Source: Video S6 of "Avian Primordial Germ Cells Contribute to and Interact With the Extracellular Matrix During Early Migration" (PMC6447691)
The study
The authors use transgenic quail embryos to study how primordial germ cells (PGCs), the founders of the germline, relate to the extracellular matrix during their early migration. They combine single-cell RNA sequencing, staining of fixed embryos and live imaging with fluorescent antibodies against matrix proteins.

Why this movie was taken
It is part of the live imaging of matrix and cells in embryos not given the integrin-blocking antibody used elsewhere in the study. It shows the central germinal crescent, an extra-embryonic region at the front of the embryo, at stage HH4 in a Tg(hUbC:H2B-Cerulean-2A-Dendra2) quail. Nuclei are blue (H2B-Cerulean) and cell bodies green (Dendra2); all cells carry both, and PGCs appear larger and brighter than their neighbours. Red is fibronectin, labelled by an injected AlexaFluor 594-conjugated antibody (B3/D6). Single panel, viewed from the dorsal side, 20x; each frame is a projection of 3 confocal slices (2.3 µm each). Anterior and extra-embryonic tissue are at the top, embryonic tissue towards the bottom. One frame every 1.5 min, 46 min in total. Scale bar 50 µm.

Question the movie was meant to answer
How do the fibronectin matrix, the PGCs and the surrounding tissue each behave over time in the germinal crescent, and how do they relate to one another?

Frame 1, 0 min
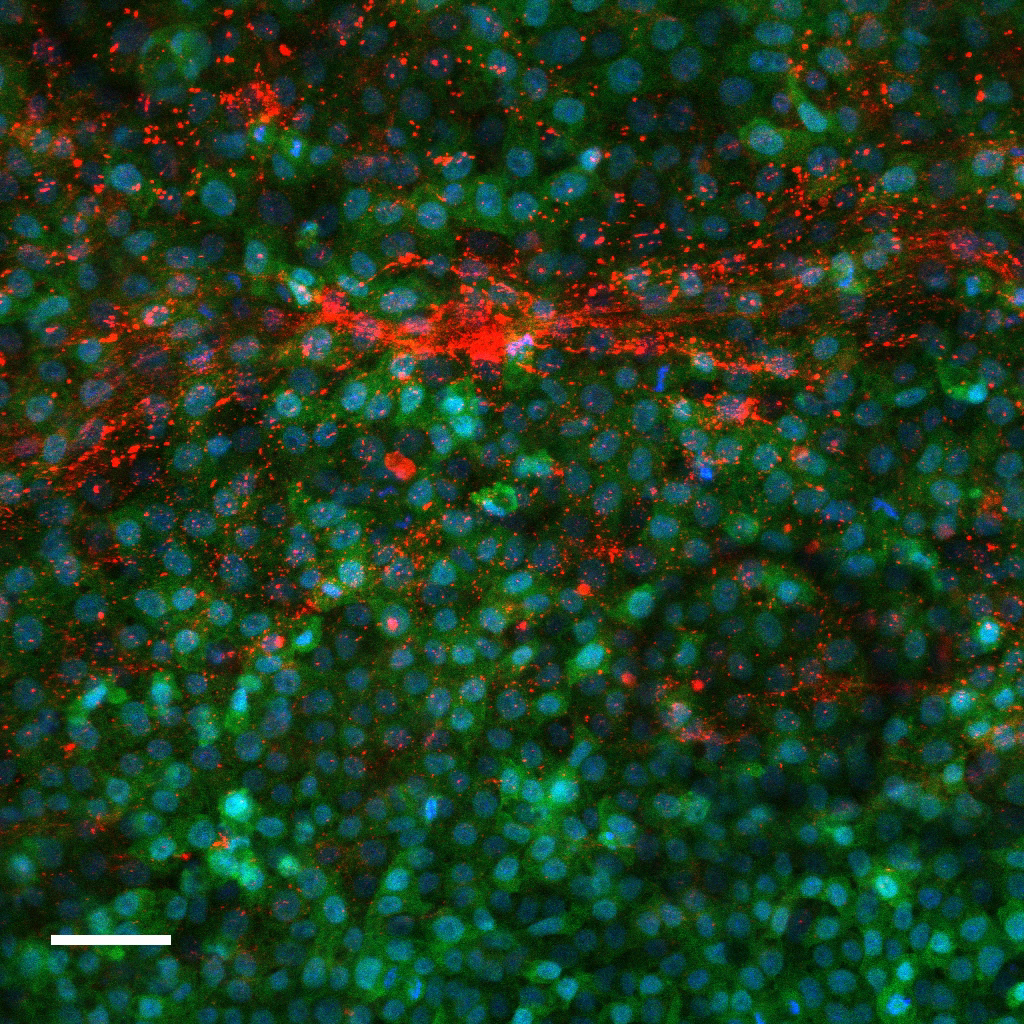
At HH4 the quail embryo is gastrulating, and the germinal crescent is a thin layered region of epiblast over hypoblast, with matrix between them. In avian embryos, PGCs arise in the epiblast, move down toward the hypoblast and collect in this crescent before entering blood vessels. Fibronectin, secreted as dimers and pulled into fibrils by integrins, could guide PGCs, give them traction, or move with the tissue and carry them along. Following antibody-tagged fibronectin alongside H2B-Cerulean and Dendra2 can test whether cells move through the matrix or travel with it.

At the start, fibronectin is already assembled into a transverse band of aligned fibrils across the anterior crescent, with a dense patch near the middle. The alignment suggests tension along the band, though one frame cannot show it. Elsewhere it is mostly puncta, probably short fibrils or internalised antibody, and it is sparse toward the embryo. Nuclei there are smaller and more crowded than anteriorly. The tissue is proliferating: condensed H2B bars mark metaphase plates, and a closely spaced parallel pair behind the band is probably an anaphase. A few Dendra2-bright cells, including an irregular one behind the dense patch, are candidate PGCs, but brightness alone does not prove identity. No motion can be judged yet.

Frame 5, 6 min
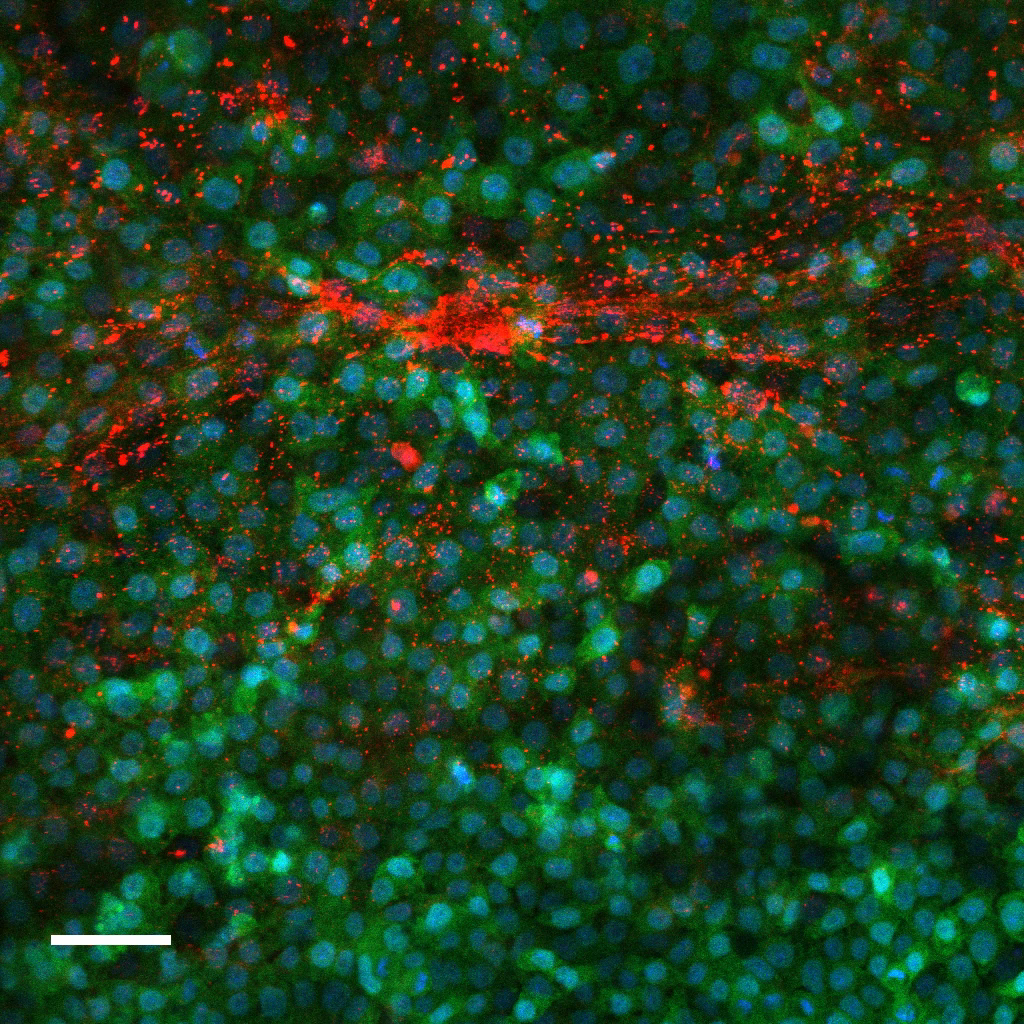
Cells are already moving faster than the fibronectin band they cross, as expected if tissue slides over a better-anchored matrix. In 6 min, nuclei overlapping and just behind the band advance about 7 µm, but its fibrils only about 3 µm and the deposits behind it about 4 to 5 µm. Nearest the embryo, nuclei and deposits advance together by about 5 µm, so coupling to the matrix varies across the crescent. The band keeps its alignment.

The irregular Dendra2-bright cell remodels its surface within single frames, passing from ragged to rounded, angular and compact. This suggests blebbing or short protrusions driven by cortical actomyosin. The cell advances only about 4 µm, against 7 µm for nearby nuclei, so it lags its neighbours. Bright, spindle-shaped cells nearer the embryo outpace some deposits, but ordinary nuclei do too, so this alone is no sign of active migration.

Division continues: a metaphase plate at the rear of the band splits at about 4 min, marking anaphase. The earlier pair of bars behind the band moves from about 14 to 18 µm apart before fading from view.

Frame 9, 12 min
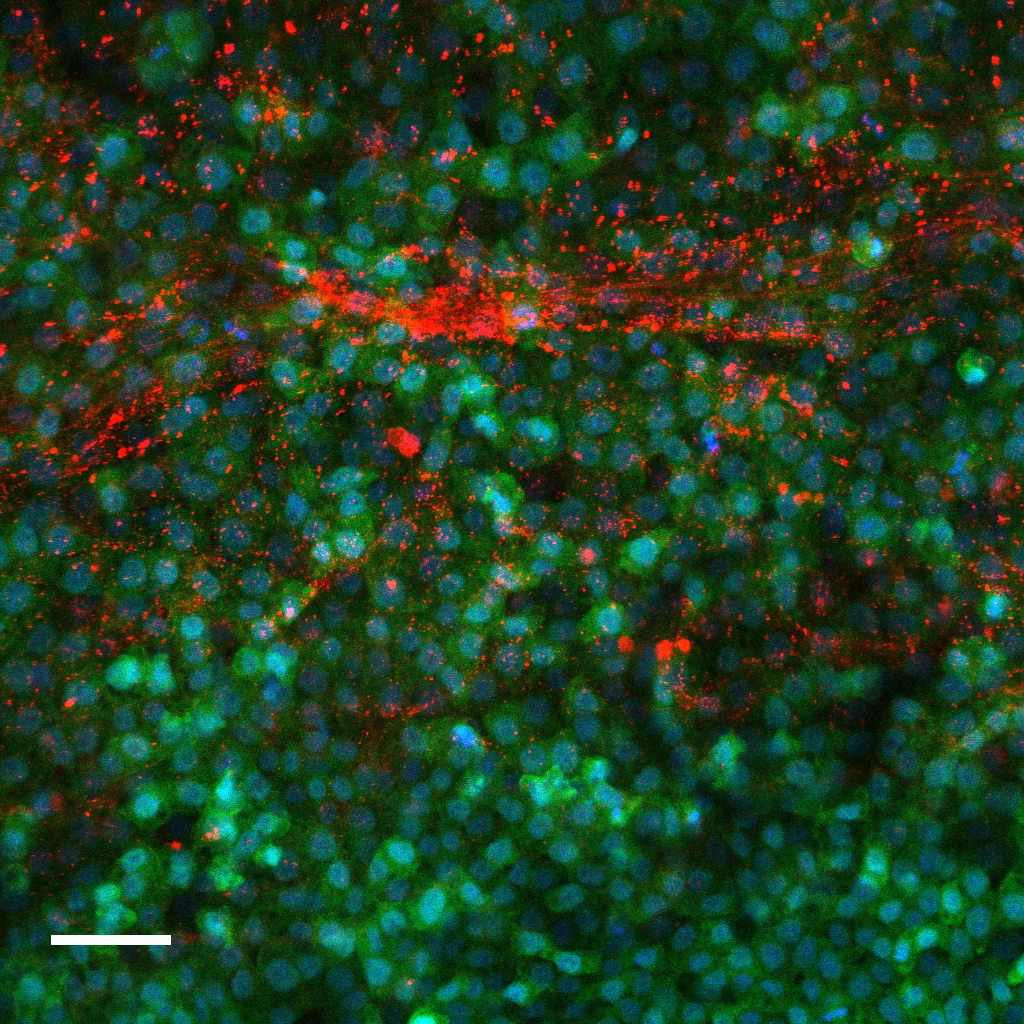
The tissue keeps flowing anteriorly, and the fibronectin follows more slowly wherever it forms the band. Nuclei over and behind the band advance about 8 µm, while its fibrils advance about 5 µm, and the dense patch about 6 µm, without losing alignment. Near the embryo, deposits move about 7 to 8 µm, close to the pace of nuclei there. Fibronectin ahead of the band, static before, now advances about 5 µm; a small shift of the whole embryo could add to this common speed-up, but not to the slip between cells and fibrils.

The irregular Dendra2-bright cell behaves differently from its surroundings. It stretches toward the embryo and slips back about 3 µm as adjacent nuclei move forward, a relative displacement of roughly 10 µm. That suggests active crawling or changing adhesion, but weaker attachment to a moving layer could also leave it behind. Its ragged outline keeps changing. The foremost bright cell between it and the band also lags, gaining only about 2 µm.

The spindle-shaped candidates nearer the embryo become more rounded and travel nearly as far as neighbouring deposits, so tissue transport could account for most of their advance. Near the embryo, a fibronectin-rich clump brightens abruptly, probably by entering the focal planes.

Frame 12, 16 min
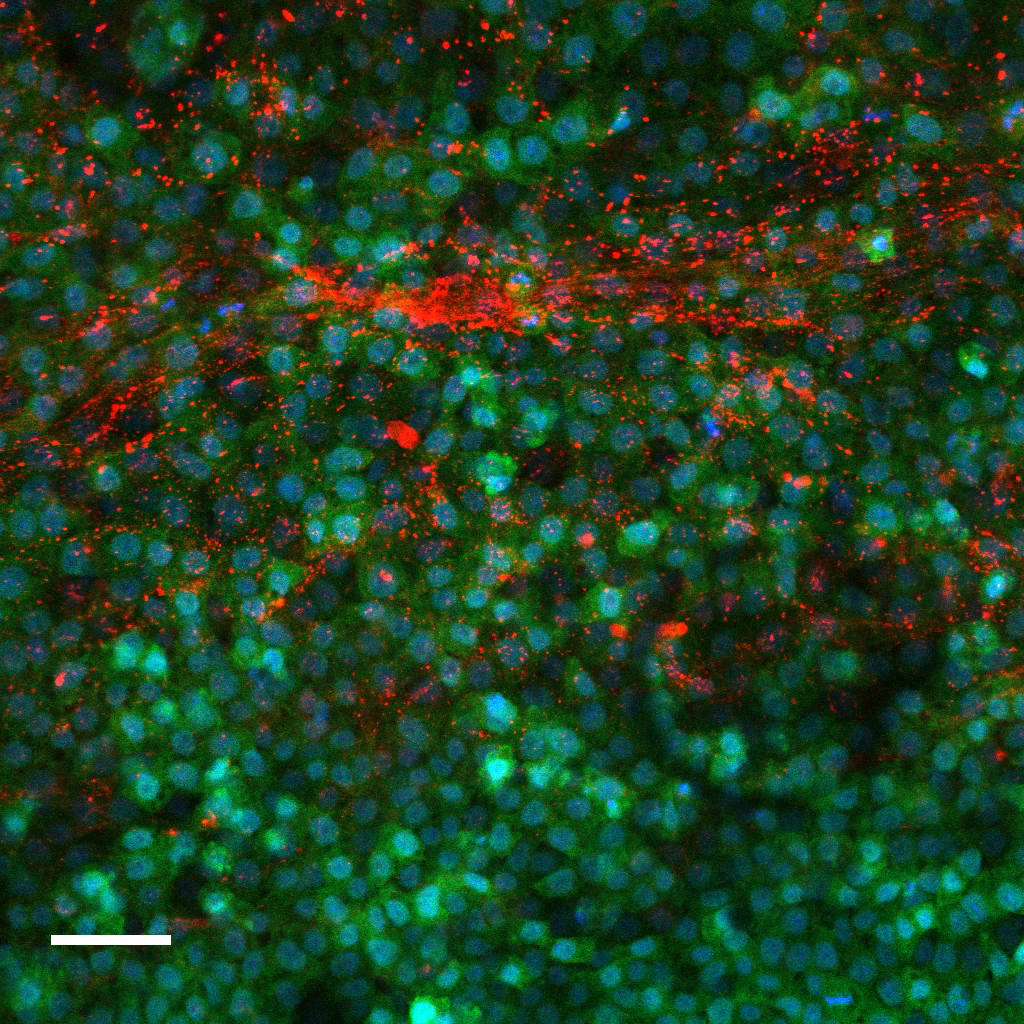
The tissue continues anteriorly, with nuclei over and behind the band advancing about 7 µm. Fibronectin deposits behind the band advance only about 4 to 5 µm, and the dense patch and the compact fibronectin-rich body about 3 to 4 µm, so cells and matrix remain only loosely coupled. Layers sliding within the thin projection would explain the steady slip.

The irregular Dendra2-bright cell pulls in its extension and becomes compact, moving forward about 9 µm, slightly farther than its neighbours. Its earlier backward excursion therefore looks less like sustained crawling and more like temporary stretching followed by actomyosin-driven recoil, perhaps as an adhesion releases.

Stronger evidence of independent movement comes from a bright cell nearer the embryo, which moves obliquely: about 13 µm sideways and 12 µm forward, while most surrounding nuclei go almost straight forward by about 6 µm. A second bright, rounded cell emerges beside it, probably from another focal level, and drifts the same way. Active migration is plausible, but their shared direction also fits a locally sliding layer.

Beside the dense patch, condensed chromatin separates into two bars at about 15 min, so a cell within the band enters anaphase.

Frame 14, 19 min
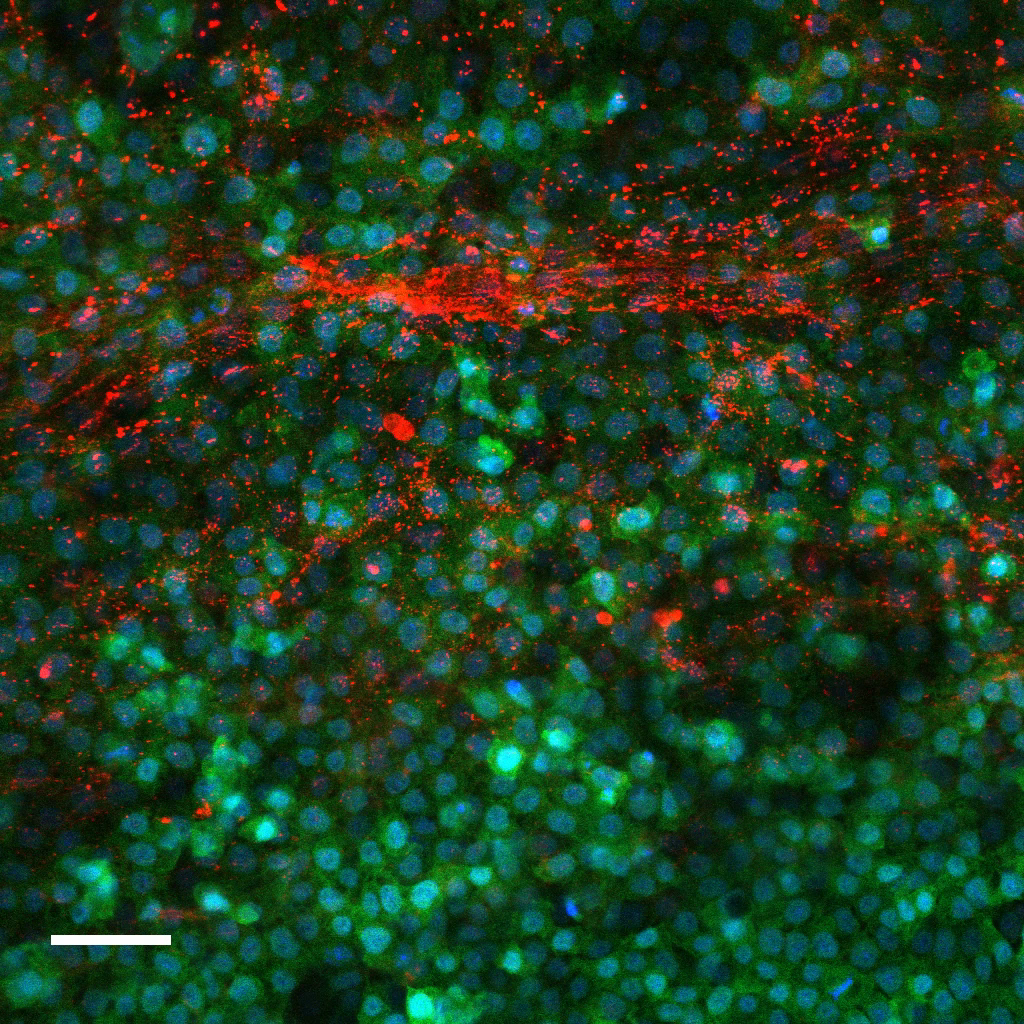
Cells and the fibronectin band are not moving as one sheet. Nuclei both ahead of and behind the band advance about 6 µm, and some nuclei overlapping it slip forward past the dense patch, which moves only about 3 to 4 µm. Because cells are faster on both sides as well as within the band, tissue probably slides over fibrils in a slower or better-anchored layer.

Near the embryo, bright candidate PGCs keep drifting sideways, one by about 5 µm, while neighbouring nuclei go forward or slightly the other way. This strengthens the case for independent movement without excluding a sliding layer. The irregular cell travels with its surroundings, but a lobed Dendra2-bright region now sits anterior to its nucleus, suggesting renewed blebbing. Bright cells just ahead of it appear linked by thin cytoplasm, either a new contact or one entering focus.

Proliferation continues: a parallel pair of H2B bars appears far laterally behind the band and separates, probably an anaphase.

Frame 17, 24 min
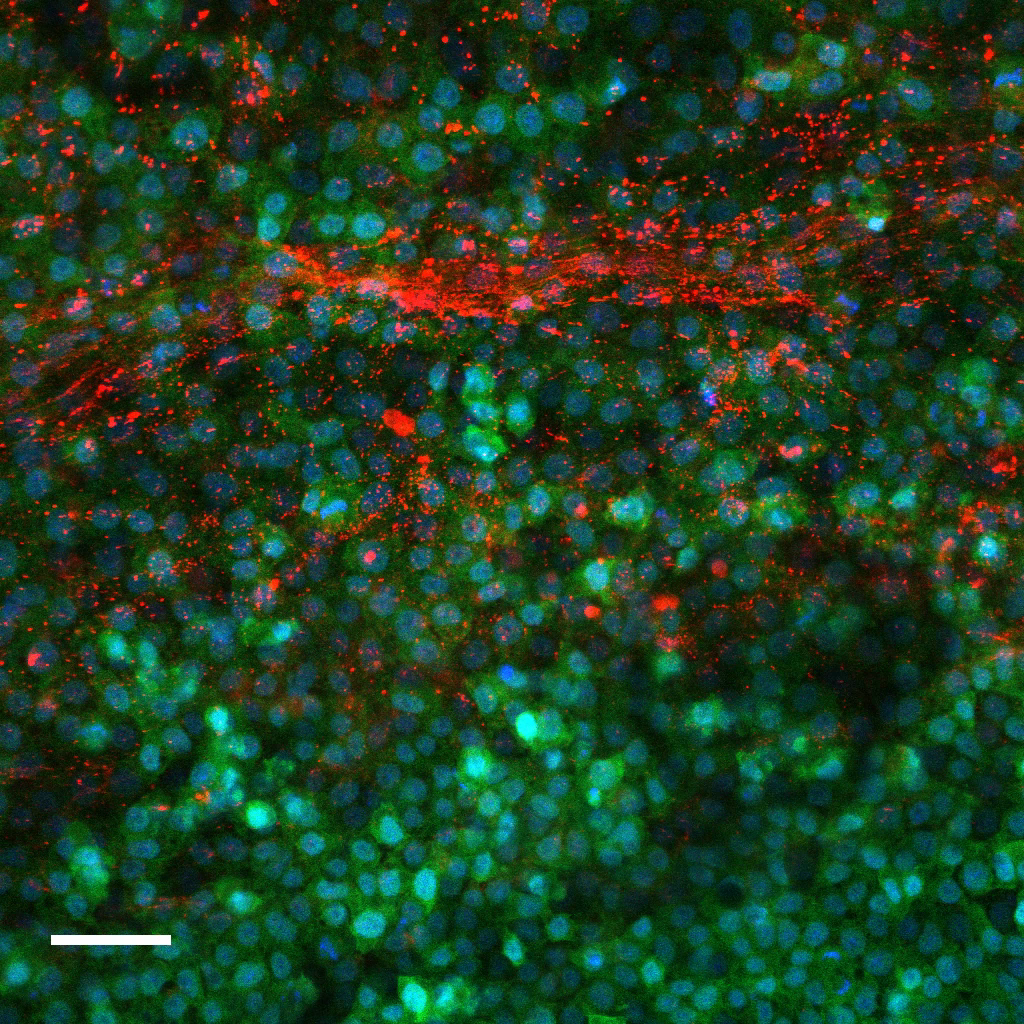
Two candidate PGCs near the embryo now give clear evidence of movement independent of tissue flow. Both travel about 12 to 13 µm toward the loose lateral group of bright cells in under five minutes, keeping roughly the same spacing. One had been drifting the opposite way, so it reverses. Neighbouring nuclei advance about 4 to 5 µm and drift only about 3 µm in that lateral direction, and a bright cell a few diameters away moves little more than they do. A sliding layer would have to be very local, so active migration is likelier, though dragging by unseen cells remains possible.

The fibronectin band still lags and deforms: its lateral tip gains about 3 µm and drifts sideways about 5 µm, the dense patch gains only about 2 µm, and some fibrils begin to curve, as expected under uneven traction.

Just behind the band, the bright cells shorten their thin cytoplasmic link and round up. The foremost slips back about 5 µm against the flow as the irregular cell advances a similar distance, probably through retraction.

Farther back, a Dendra2-positive cell condenses its H2B-labelled chromatin into a bar, consistent with reaching metaphase.

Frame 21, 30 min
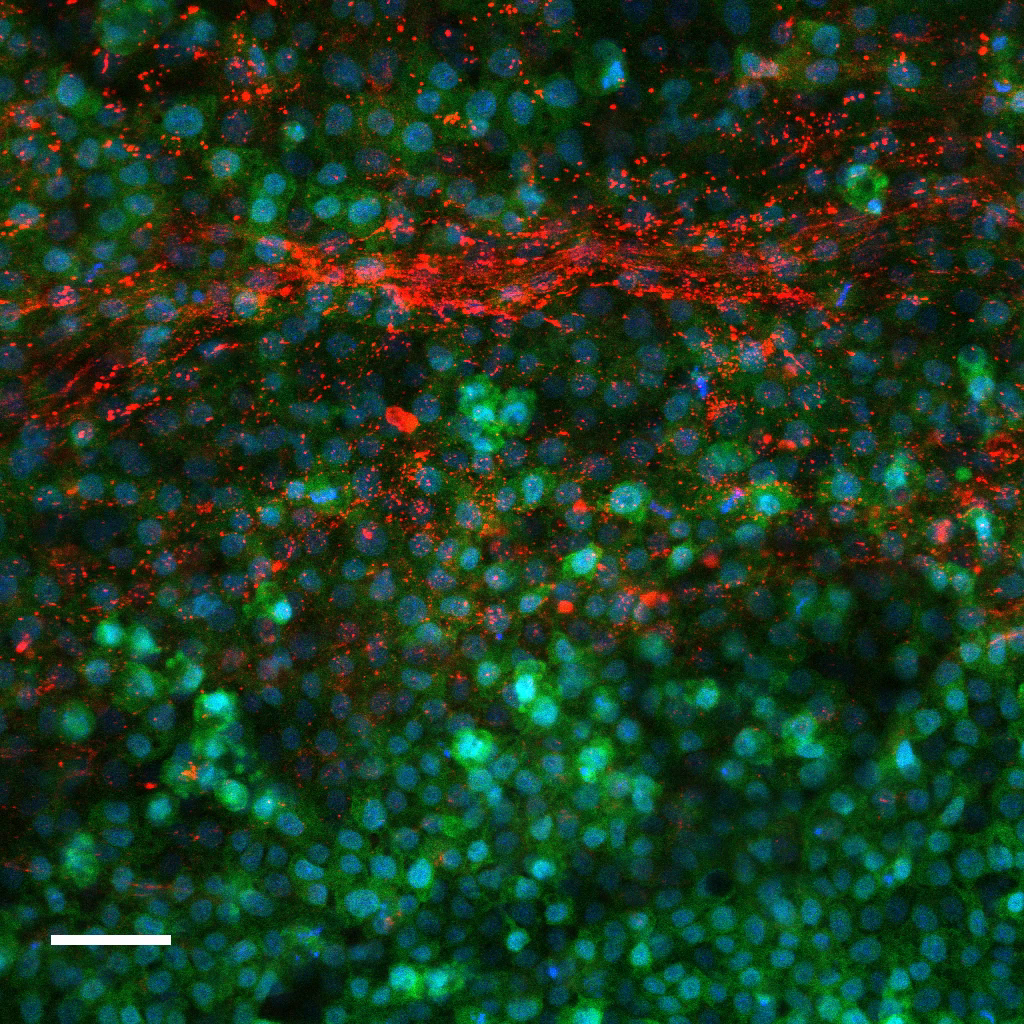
Candidate PGCs now follow different paths. One very bright cell near the embryo advances about 15 µm, against roughly 8 µm for nuclei around it. A Dendra2-bright lobe bulges from its leading side partway through, then shrinks as the body moves up, consistent with the bleb-based migration of zebrafish PGCs (PMC8260996). Farther laterally, two bright cells shift sideways about 10 to 12 µm toward a loose bright group. Nuclei there also drift that way by about 5 to 8 µm, so much of this shift may be tissue transport.

Just behind the band, the bright cells draw together into a compact, lobed cluster whose leading edge retreats about 6 µm while tissue nuclei pass it by about 5 to 6 µm. This contraction against the flow shows local independence more clearly, though the cluster could lie in a slower layer.

The fibronectin band advances only about 2 µm but becomes wavier, one stretch bowing anteriorly, probably from uneven tissue traction or buckling. A compact fibronectin-rich body nearer the embryo moves sideways about 11 µm, against 3 to 5 µm for its surroundings, perhaps inside or attached to a moving cell.

The metaphase plate noted earlier tilts without separating, suggesting spindle rotation before anaphase.

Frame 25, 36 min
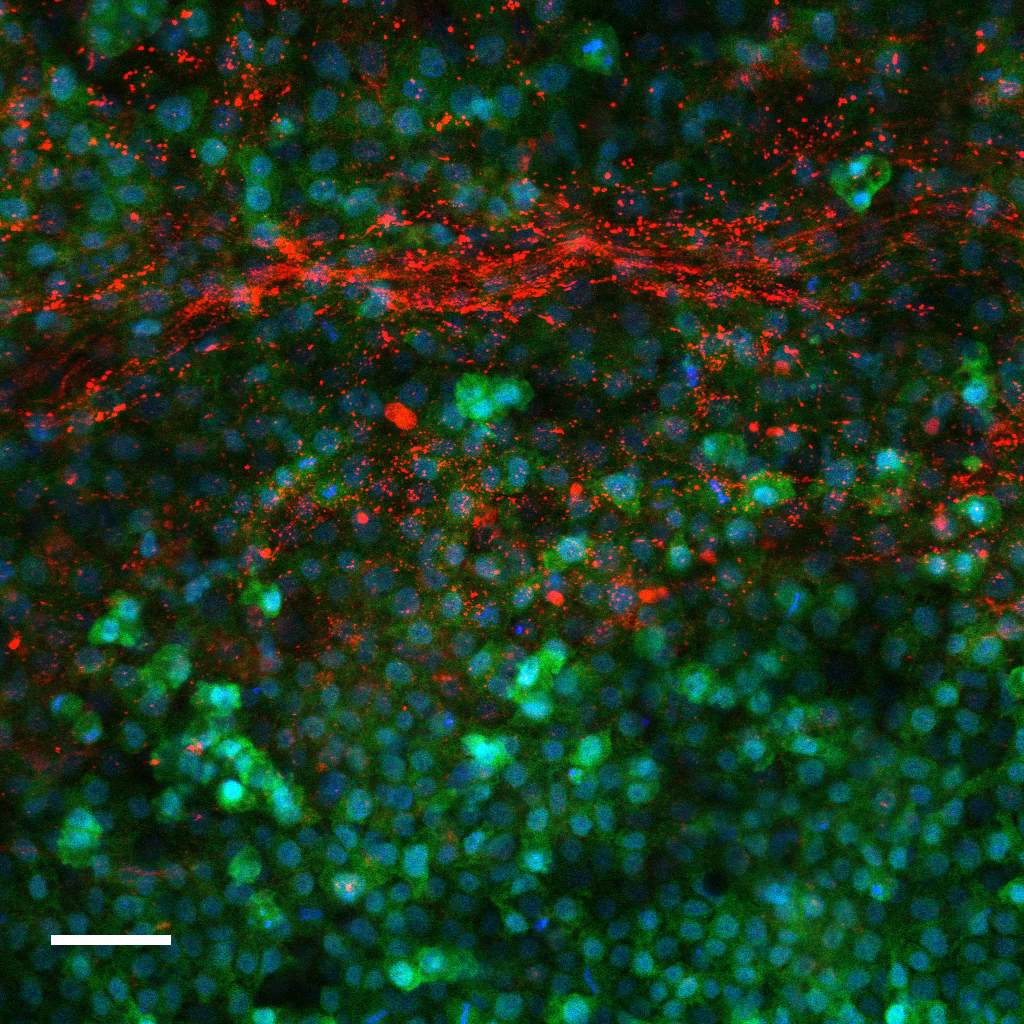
The candidate PGCs that had been moving sideways now stall as they meet the loose lateral group. One stays within about 1 to 3 µm of its position while many nearby nuclei advance roughly 4 to 5 µm. Small rounded Dendra2 bodies crowd the group early on, then give way to smoother cells arranged in a chain. Their rapid loss favours retracted blebs over lasting fragments of a dying cell, and the stall may reflect adhesion between cells, though focus changes could contribute.

Closer to the midline, another bright cell makes no headway against a tissue advance of about 4 µm, shifting instead about 5 µm sideways as its outline turns spiky. Behind the band, the lobed cluster draws in its rear and rounds up.

The fibronectin band stops advancing while nuclei crossing it still gain about 4 µm. Its bend sharpens and slides laterally, so it deforms without breaking.

Division is conspicuous: the tilted metaphase plate separates at about 33 min, its H2B bars reaching 15 µm apart; another plate within the lateral part of the band separates too. Beside the lateral group, a rounded Dendra2-rich cell splits into two rounded daughters, so at least some Dendra2-rich cells here are dividing, although its identity as a PGC is unproved.

